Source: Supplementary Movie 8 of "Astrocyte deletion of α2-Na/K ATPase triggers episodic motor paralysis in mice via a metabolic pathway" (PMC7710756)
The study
The authors delete the ion pump α2-Na/K ATPase from astrocytes in mice, because mutations in this pump cause familial hemiplegic migraine in people, and examine the effects on behaviour, cortical activity and brain metabolism.

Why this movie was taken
It is one of a series of wide-field recordings made through a plexiglass window fixed over the intact skull of awake, head-fixed mice, with no stimulus applied. The mouse is a conditional knockout (mGFAP-Cre; α2-Na/K ATPase loxP/loxP) that also carries Thy1-GCaMP6f, a calcium sensor in neurons. Both panels show the same view of the cortex, with both hemispheres. Left (Tot. Hgb): change in total hemoglobin, from intrinsic optical signals; colour bar in Δ(µM), about -10 to 10. Right (Neur. Ca): neuronal calcium from GCaMP6f fluorescence, corrected for hemoglobin; colour bar in ΔF/F, about -0.15 to 0.15. Red is above zero, white is zero, blue is below. The label sCSD4 is the authors' number for this recording. Playback is 10x real time; there is no printed clock or length scale. The mouse's exact age and the image orientation are not stated.

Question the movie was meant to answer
Do total hemoglobin and neuronal calcium change across the cortex of an unstimulated awake mouse, and if so where, when, and how do the two signals compare?

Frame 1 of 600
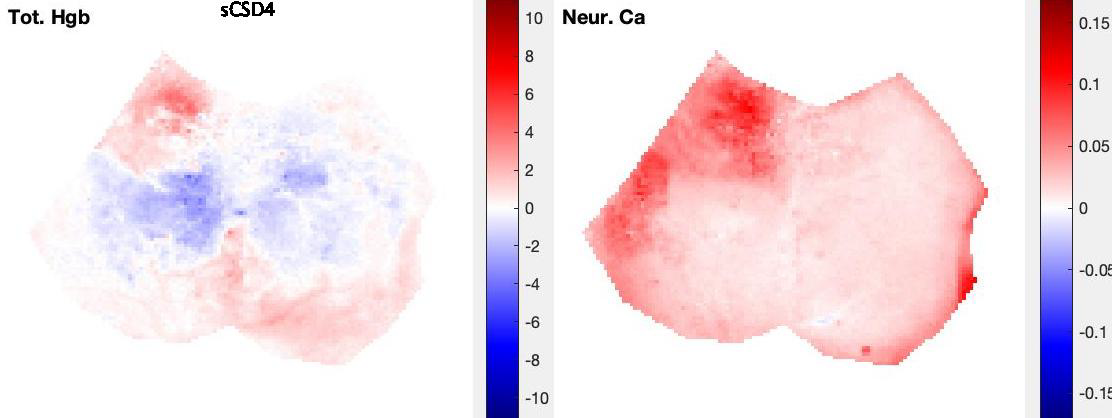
The system is the cortex of an awake mouse, where neurons, astrocytes and blood vessels work as a unit. When neurons fire they release K+ and glutamate. Astrocytes clear both, and their α2-Na/K ATPase helps: in cortical slices from mice with too little of this pump, astrocytes clear both more slowly (PMC4967947). Active tissue normally also dilates its arterioles, raising local blood volume. Because this mouse's astrocytes lack the pump, K+ and glutamate may linger and push neurons toward runaway depolarization. The recording tests whether that happens without a stimulus, and the label sCSD suggests a spontaneous cortical spreading depolarization.

The two hemispheres already differ. In one, GCaMP6f reports raised neuronal calcium, roughly 0.08-0.09 ΔF/F, in a territory that stops at the midline and, toward mid-hemisphere, at a nearly straight edge, and also along the lateral margin; most of the opposite hemisphere is only about 0.01-0.02 up. Total hemoglobin is up a few µM in the raised end territory, as coupling would predict, but down by about 2-3 µM in the neighbouring mid-hemisphere and, more weakly, in the other hemisphere, so blood volume does not simply mirror calcium. The straight edge could be a front, but one frame cannot show whether it moves. Zero in both maps behaves as each spot's own average over the recording with any straight-line trend removed, so the values report change rather than distance from a resting level.

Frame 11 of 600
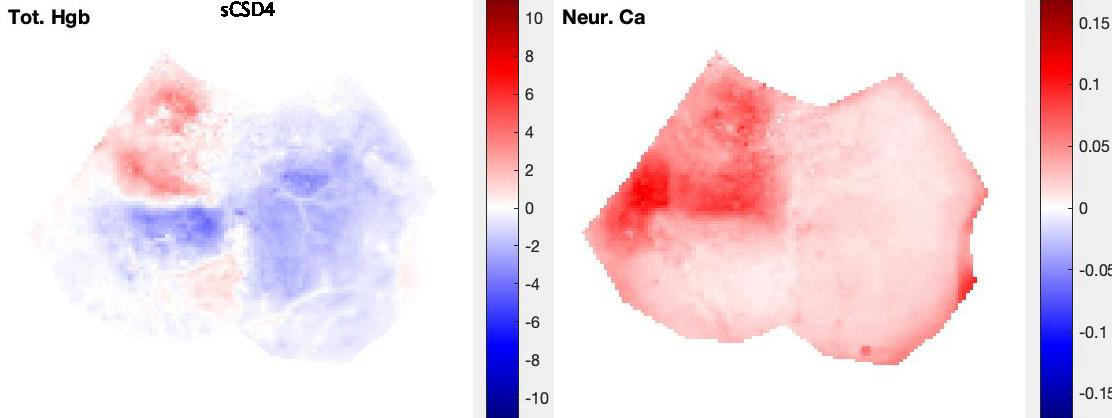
A wave of neuronal depolarization is advancing through one hemisphere, which makes ordinary spontaneous activity unlikely. The straight edge of the raised calcium moves steadily from the end territory into mid-hemisphere, and the lateral margin brightens at the same level, so it belongs to the same broad front. The front covers about 1% of the width of both hemispheres per frame; if a frame is about a second and the cortex spans roughly 10 mm, that is near 6 mm/min, a spreading-depolarization pace rather than a synaptic one (3-4 mm/min in mouse cortical slices, PMC4967947). Neurons in the starting territory dim to about 0.06 ΔF/F. Neurons in the opposite hemisphere show no front, so the wave is confined to one side, as expected for depolarization carried by local K+ and glutamate diffusion, which loss of astrocytic clearance could favour.

Vessels follow in two phases. Total hemoglobin is lowest, about -3 to -4 µM, in a band at and just ahead of the front. Much of that dip was already there before the front arrived, but it deepens by up to about 1 µM near the midline as the front approaches, probably from vasoconstriction. A rise then begins a few frames behind the front. Hemoglobin also falls 1-2 µM on both sides within the first two frames, with a small mirror-image step up in calcium on both sides, so a systemic change or a start-of-record effect, with imperfect hemoglobin correction, is likelier than local neuronal activity there.

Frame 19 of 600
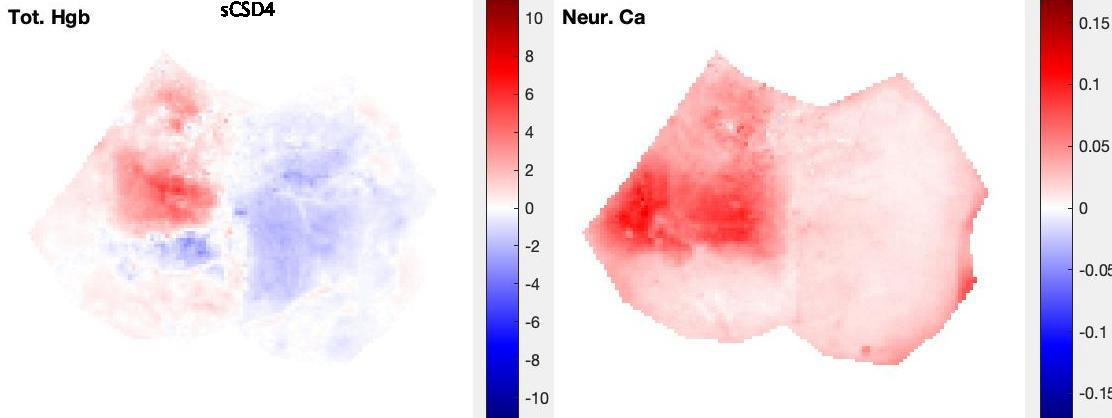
The depolarization keeps recruiting neurons through mid-hemisphere as a travelling band. Calcium is now highest just behind a further-advanced front, the lateral focus and the medial part have largely joined, and neurons in the starting territory are fading toward 0.05 ΔF/F. That fits gradual recovery, though they are not yet back to zero. The wave still stops at the midline.

Vessels behind the front are dilating or filling: total hemoglobin climbs to about 6 µM, and this rise trails the calcium front by a somewhat wider gap. The front has also moved into tissue where hemoglobin was already low, so the dip now lies largely beneath active neurons. It is narrower and weaker, perhaps because constriction, plausibly driven by high K+, is giving way to dilators released by depolarized tissue.

Hemoglobin is also recovering in the opposite hemisphere and turning slightly positive ahead of the wave, without a matching calcium rise, which supports a systemic contribution.

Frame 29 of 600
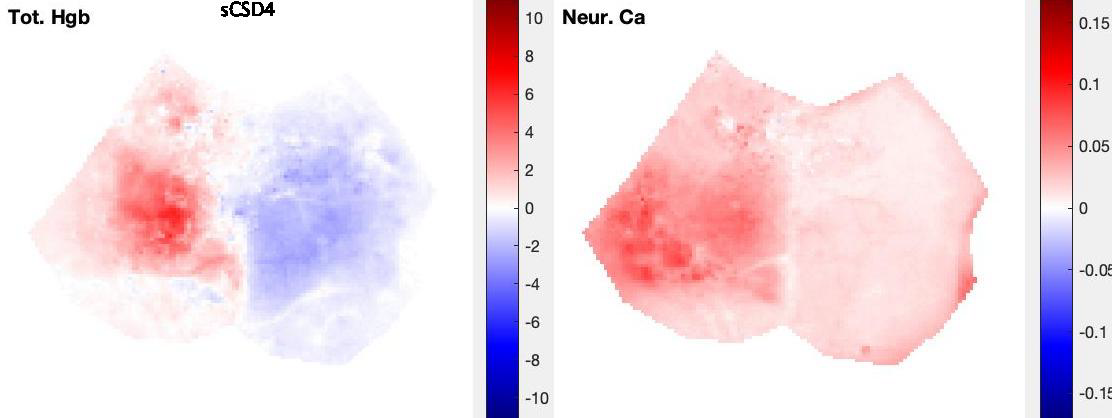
The depolarization is still advancing toward the far end of the hemisphere, but more weakly. Neurons at the front now reach roughly 0.06-0.08 ΔF/F, and those behind it keep fading. This fits ion gradients being restored behind the wave, probably by neuronal pumps and the remaining astrocytic ones. The lateral cortex stays brightest but has become patchy, so neighbouring neurons may be recovering at different rates, although imperfect hemoglobin correction near vessels could add to this.

The vessels that were low in blood have largely switched to dilation. The dip broke into islands and vanished there, while total hemoglobin rose toward 6-7 µM behind it and extended medially. A faint new dip now lies near the advanced front, so the constriction probably travels with the wave.

I said the opposite hemisphere was recovering; instead its hemoglobin is falling again, more widely, to about -3 µM, with calcium unchanged. Systemic or remote vascular control could explain this, but local neuronal depolarization does not.

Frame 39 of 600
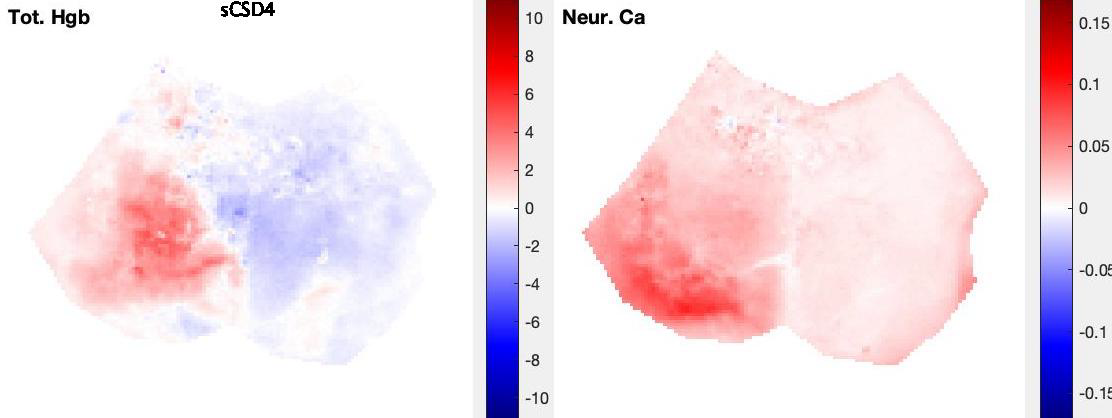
The depolarization is running into the far end of its hemisphere and has regained strength, so my remark that it was advancing more weakly held only for that moment. Neurons in the lateral and middle part of the front brighten to roughly 0.08-0.09 ΔF/F, and the scattered patches merge into a continuous band. The medial arm got there first: it reaches the far end about five frames before the lateral part but peaks at only about half the height, and its neurons are already declining. Recruitment therefore differs regionally in speed and size, perhaps through differences in excitability, K+ clearance or sensor level. Mid-hemisphere neurons behind the wave fade to about 0.03, and those in the starting territory to about 0.01, consistent with continued ionic recovery. The other hemisphere's neurons remain uninvolved.

Vessels keep following: the blood-volume rise spreads laterally and toward the far end, while its peak eases to about 4-5 µM. The small dip shifts outward with the front, supporting a travelling constriction. Hemoglobin is returning to baseline in the starting territory and turns negative beside the midline, which could be early post-wave constriction. The opposite hemisphere's dip eases slightly without a calcium front.

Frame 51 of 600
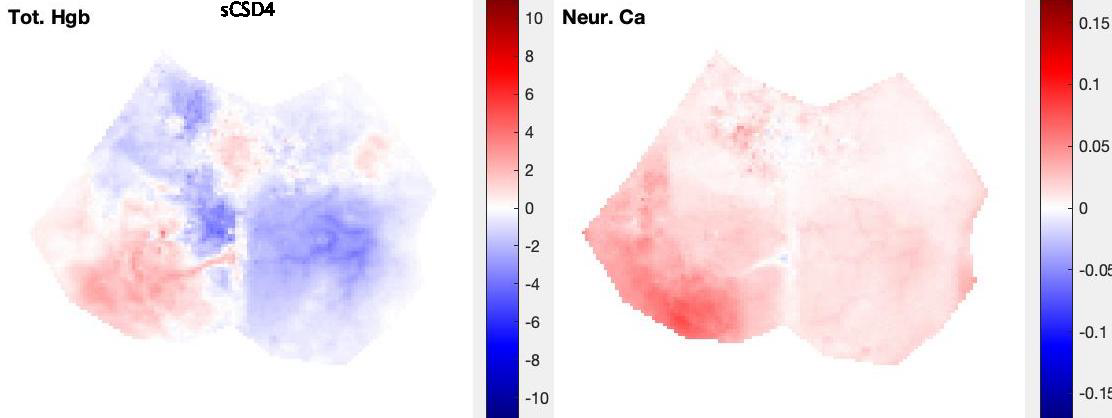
The depolarization recruits its last cortex and then subsides. Calcium along the far margin climbs to a peak about two-thirds of the way through this interval, after which there is no fresh tissue ahead and no new front appears. Neurons there then ease to about 0.06-0.07 ΔF/F, while mid-hemisphere neurons sink to about 0.02 and the starting territory to about 0.01. Ion gradients are probably being restored in the order the wave disrupted them.

Vessels are entering a third phase. The small dip at the far end has given way to a slight rise, and the remaining blood-volume increase, now about 2-2.5 µM, has withdrawn toward the last-recruited tissue. Behind it, total hemoglobin falls to about -2 to -3 µM in the starting territory and nearly -4 beside the midline, supporting delayed post-wave constriction. A lasting fall in blood flow or volume after an early rise is a familiar sequel of spreading depolarization (PMC11505892).

The opposite hemisphere's dip first eases, then deepens within about one frame to more than -3 µM along a vessel-like pattern. Its faint calcium rise appears in the same frame and carries similar vessel outlines, so imperfect hemoglobin correction is likelier than a depolarization there.

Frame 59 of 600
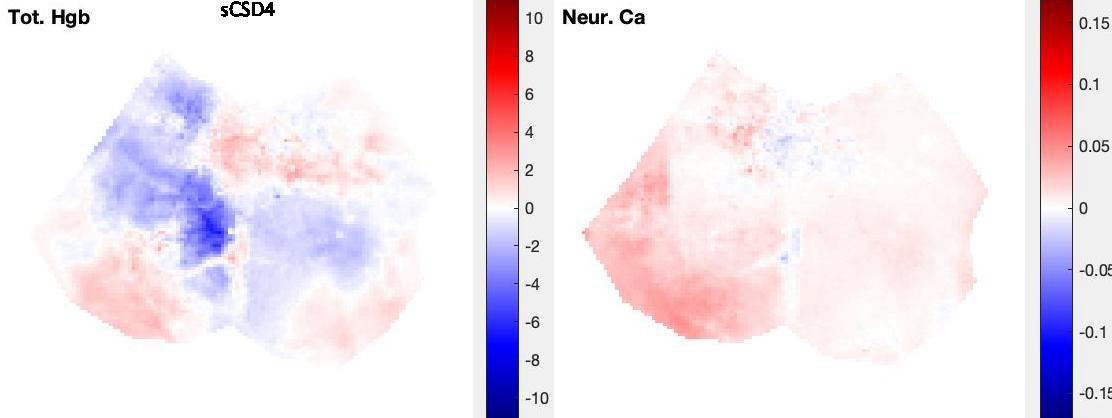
Neurons continue to recover while the vessels behind the wave constrict further. Calcium in the last-recruited far end eases to about 0.03-0.04 ΔF/F with no new front, whereas the lateral cortex beside mid-hemisphere, reached much earlier, has almost stopped fading and sits near 0.02-0.03. Decline is therefore not strictly in the order of recruitment.

Total hemoglobin beside the midline falls to about -5 to -6 µM, and the deficit spreads laterally through mid-hemisphere to about -2 to -3 µM. The blood-volume rise shrinks to under 2 µM at the far end. In the opposite hemisphere, hemoglobin instead recovers toward -1 µM in quick steps late in this interval, and turns slightly positive at its margins. This divergence argues that the wave hemisphere's deficit is mainly local post-wave constriction rather than a systemic change. Lingering K+ or vasoconstrictor lipids could sustain it, but neither is measured here.

The opposite hemisphere's faint calcium signal steps down in the same frames as its hemoglobin steps up, which supports imperfect correction over depolarization there.

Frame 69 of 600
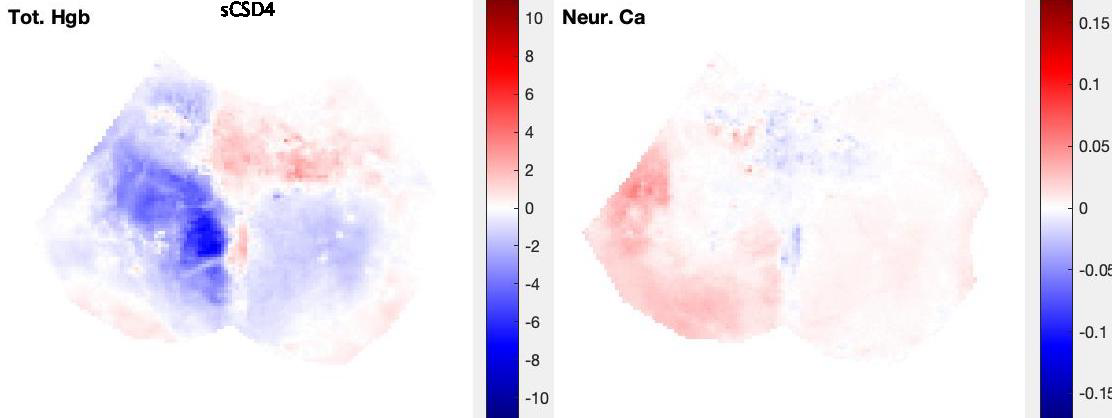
The vessels' post-wave constriction is sweeping along the path the depolarization took. Total hemoglobin falls to about -7 µM beside the midline, where it bottoms out a few frames before the end of this interval, and to about -4 to -5 in mid-hemisphere. The deficit moves into the far end, where the blood-volume rise shrinks to a rim near 0.5 µM. In the starting territory the deficit eases to about -1 to -2 µM, so the vessels reached first are starting to relax.

Neurons under the deepest deficit show calcium still coming down from the wave, at about 0.01 ΔF/F, with no sharp fall to match the vessels. Sustained arteriolar constriction therefore fits better than a loss of demand, although GCaMP6f could miss depressed firing and its zero is only a record average.

Far-end neurons ease to about 0.02-0.025 ΔF/F, but the lateral patch beside mid-hemisphere brightens slightly, from about 0.025 to 0.035. Hemoglobin falls slightly there over the same frames, so slow recovery of those neurons and imperfect correction are both possible. The patch brightens in place, without a front.

The opposite hemisphere's hemoglobin stays near -1 to -1.5 µM, so its recovery has stalled.

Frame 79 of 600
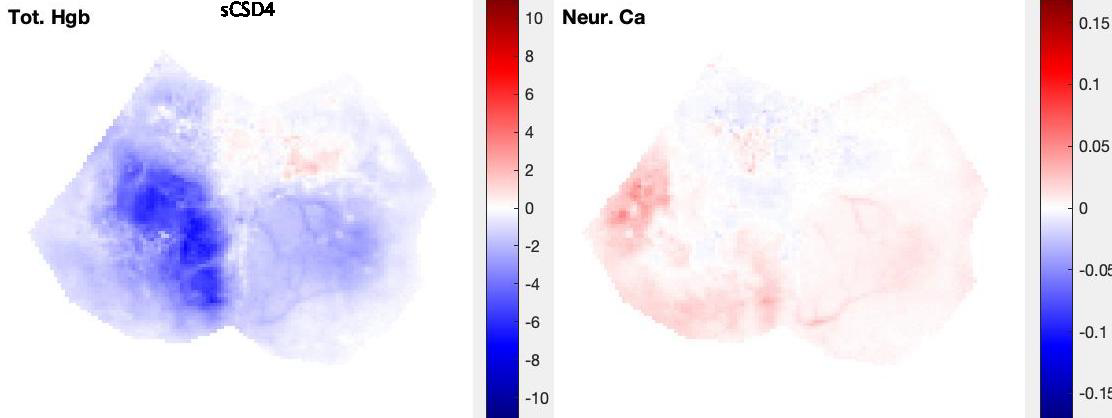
Two vascular processes now overlap: slow post-wave constriction on the wave side and an abrupt brain-wide drop in blood volume. At first, mid-hemisphere and the medial far end keep losing hemoglobin, to about -5 µM, while the opposite hemisphere eases toward -0.5, so this deepening is local. Tissue beside the midline, where the deficit was deepest, is already refilling. Hemoglobin then falls by about 1 µM within one frame on both sides, reaching -2 to -2.5 opposite and about -6 in mid-hemisphere. The far-end rim turns negative and the rise over the midline vessels disappears. Such synchrony suggests a systemic cause, perhaps a change in arousal or blood pressure, so the far end's deficit cannot be credited to local constriction alone. The starting territory loses only a few tenths of a µM in the drop and stays near -1, so its vessels keep most of their relaxation.

The opposite hemisphere's faint calcium signal rises in the frame of the drop and again outlines vessels, further favouring imperfect correction. On the wave side, far-end neurons keep declining, to roughly 0.01-0.02 ΔF/F, and the lateral patch shrinks to about 0.03.

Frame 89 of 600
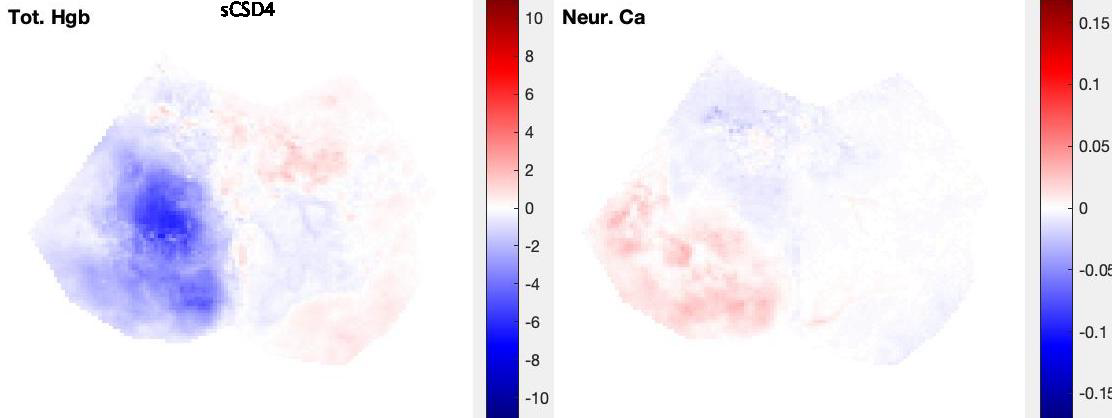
The post-wave constriction is shifting toward the last-recruited cortex as the brain-wide drop lifts. In the opposite hemisphere, total hemoglobin recovers to within about 0.5 µM of zero, with a quick step to slightly positive at its lateral far margin. Against that rise, the wave side's lateral far end falls to about -2 to -3 µM, so its vessels are probably constricting locally. Beside the midline the deficit eases quickly to about -2 to -3, while mid-hemisphere only begins to ease, from about -6 to -5.5. The starting territory recovers toward zero, in keeping with early relaxation there, though the systemic rise may contribute.

The lateral patch's calcium drops quickly, from about 0.03 to 0.01 ΔF/F, as its neurons recover, while the gap beside it fills to about 0.02, so the far-end decline is not continuous. Without a travelling front, a second depolarization is unlikely. Hemoglobin there is low, so residual activity or imperfect correction fits better. Calcium in the starting and medial mid-hemisphere tissue crosses to about 0.01 below zero, but that zero is only a record average, so the crossing need not mean depressed firing.

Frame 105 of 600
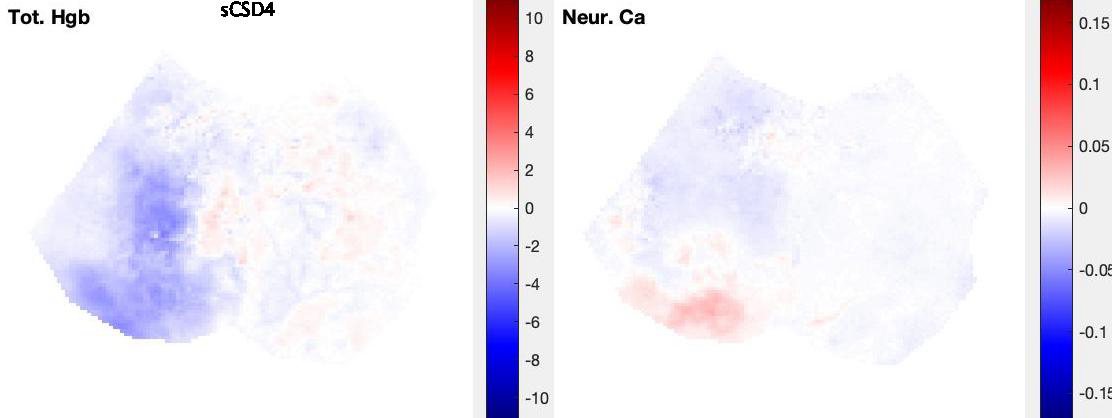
The constricted vessels are now relaxing in roughly the order the wave reached them. Total hemoglobin in mid-hemisphere recovers steadily from about -5 to -2.5 or -3 µM, the medial far end to about -1 or -2, and tissue beside the midline turns slightly positive. The lateral far end, recruited last, reaches its lowest point only now, near -2.5, and is just turning upward. The opposite hemisphere gives up its small rise and settles near zero, so this relaxation is local, not systemic. The starting territory lags slightly, slipping back to about -0.5 µM.

Most lateral neurons fall back to about zero, and raised calcium withdraws to the far margin, where it climbs slightly to about 0.02-0.03 ΔF/F. That small climb mirrors the hemoglobin fall in the same tissue, and calcium there follows hemoglobin swings more strongly than in mid-hemisphere, so imperfect correction probably contributes alongside slow recovery of the last-recruited neurons.

Calcium in mid-hemisphere keeps sinking, to about 0.01 below zero, while the opposite hemisphere dips only faintly. Because zero is a record average rather than a resting level, this is equally a continued return toward rest after the wave; it does not show depressed firing.

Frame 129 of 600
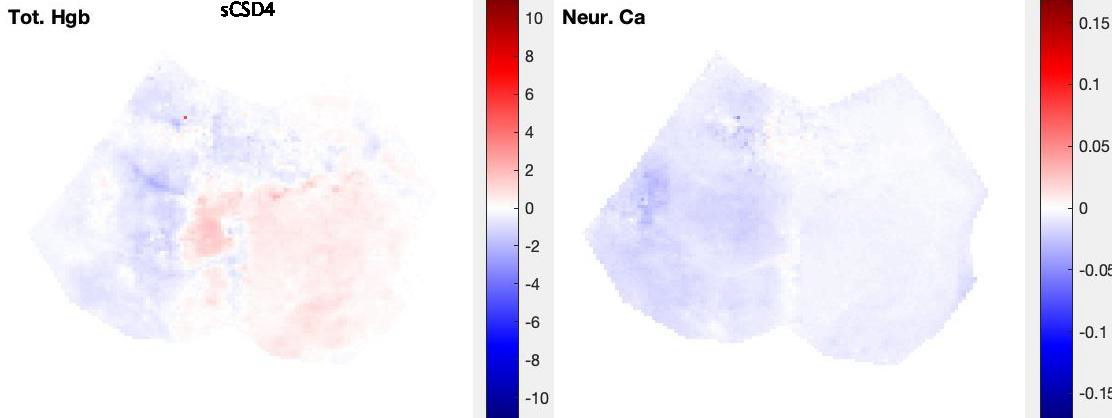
Calcium is now falling across the whole wave hemisphere, and the last raised signal has gone. The far margin's patch shrinks and drops below zero just as hemoglobin refills there, so part of that late signal was probably imperfect correction. Calcium reaches about 0.015-0.02 ΔF/F below zero in mid-hemisphere and the lateral cortex, with a sharp boundary at the midline, and is still sinking. The tissue that had lit up in the wave is the tissue that sinks. With zero set at each spot's trend-corrected average, that is what a long return from a large early rise would look like, so it cannot by itself be called post-wave depression of firing.

Vessels keep relaxing while calcium declines, so blood volume does not follow it. Total hemoglobin in both mid-hemisphere and the lateral far end recovers from about -2.3 to between -1 and -0.5 µM, the far end catching up although it was constricted last, while tissue beside the midline rises to about +1.5.

The opposite hemisphere's hemoglobin steps up by about 0.5 µM early in this interval, dips briefly and returns, so a small systemic rise probably assists the recovery.

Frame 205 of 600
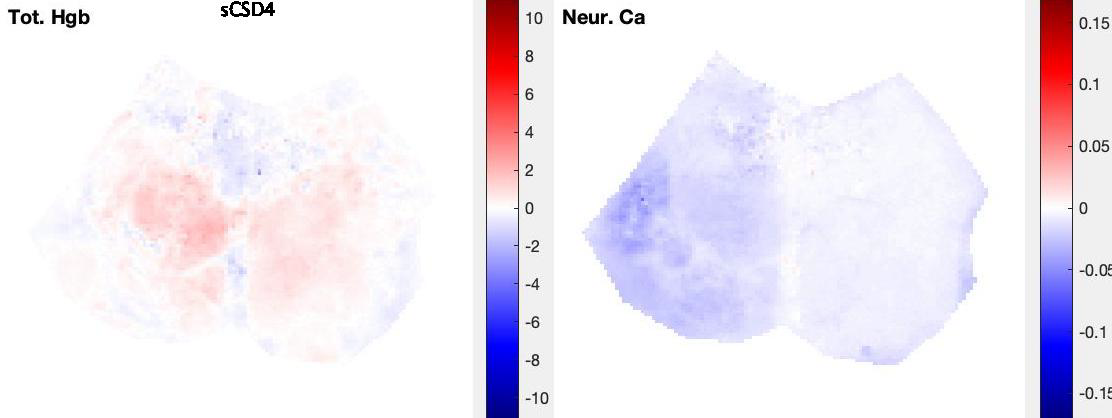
The vessels have left their post-wave constriction while calcium finishes its long decline, so blood volume and calcium remain uncoupled. Mid-hemisphere total hemoglobin climbs slowly from about -1 µM to zero. A quick rise of about 0.5 µM then lifts most of the wave side above zero, with a smaller rise in part of the opposite hemisphere, which suggests arousal or blood pressure. Lateral wave-side calcium steps down by about 0.005 ΔF/F in the same frames, so even there the correction for hemoglobin is imperfect. Afterwards both mid-hemispheres hold a mild filling of about +1 µM, up to 2 beside the wave-side midline.

Calcium on the wave side slows and levels near -0.02 ΔF/F, with -0.03 to -0.04 laterally, while the opposite side stays within 0.01 of zero. The values are lowest exactly where the wave and its aftermath had raised calcium most. Removing a straight-line trend from a recording that opens with a large rise would pull this stretch down in just that pattern, so it reads best as calcium settling to rest. Prolonged depression of firing is possible but not shown.

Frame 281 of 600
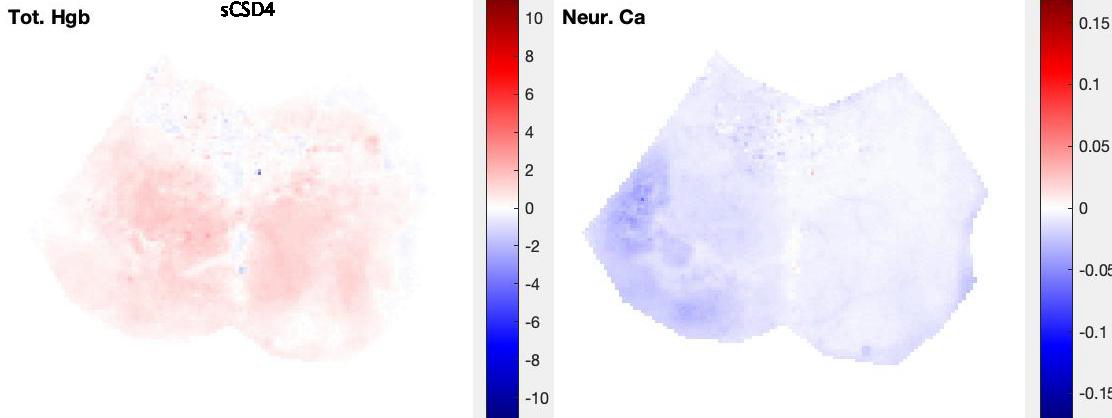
The cortex is close to steady: neurons show no new front and vessels stay mildly filled on both sides. Wave-side calcium creeps up by only about 0.003-0.005 ΔF/F in mid-hemisphere and the lateral cortex, while the far margin is unchanged or slightly lower. Lateral cortex stays lowest, at about -0.03. A creep this small, measured against a trend-corrected average, could be calcium that has stopped changing seen on a tilted baseline; regional recovery from depressed firing cannot be told apart from it.

Early in the interval, a brief hemoglobin rise of a few tenths of a µM reaches both sides. One lateral corner of the opposite hemisphere then empties slightly as its calcium signal steps up, and later refills, which again suggests systemic and regional vascular control with imperfect correction. On the wave side the mild filling spreads across most of the cortex at about +1 to +1.5 µM. The opposite mid-hemisphere holds a similar level and flickers by a few tenths of a µM, as resting vessels commonly do. The hemispheres nearly match, so any local vascular overshoot after the wave was at most modest.

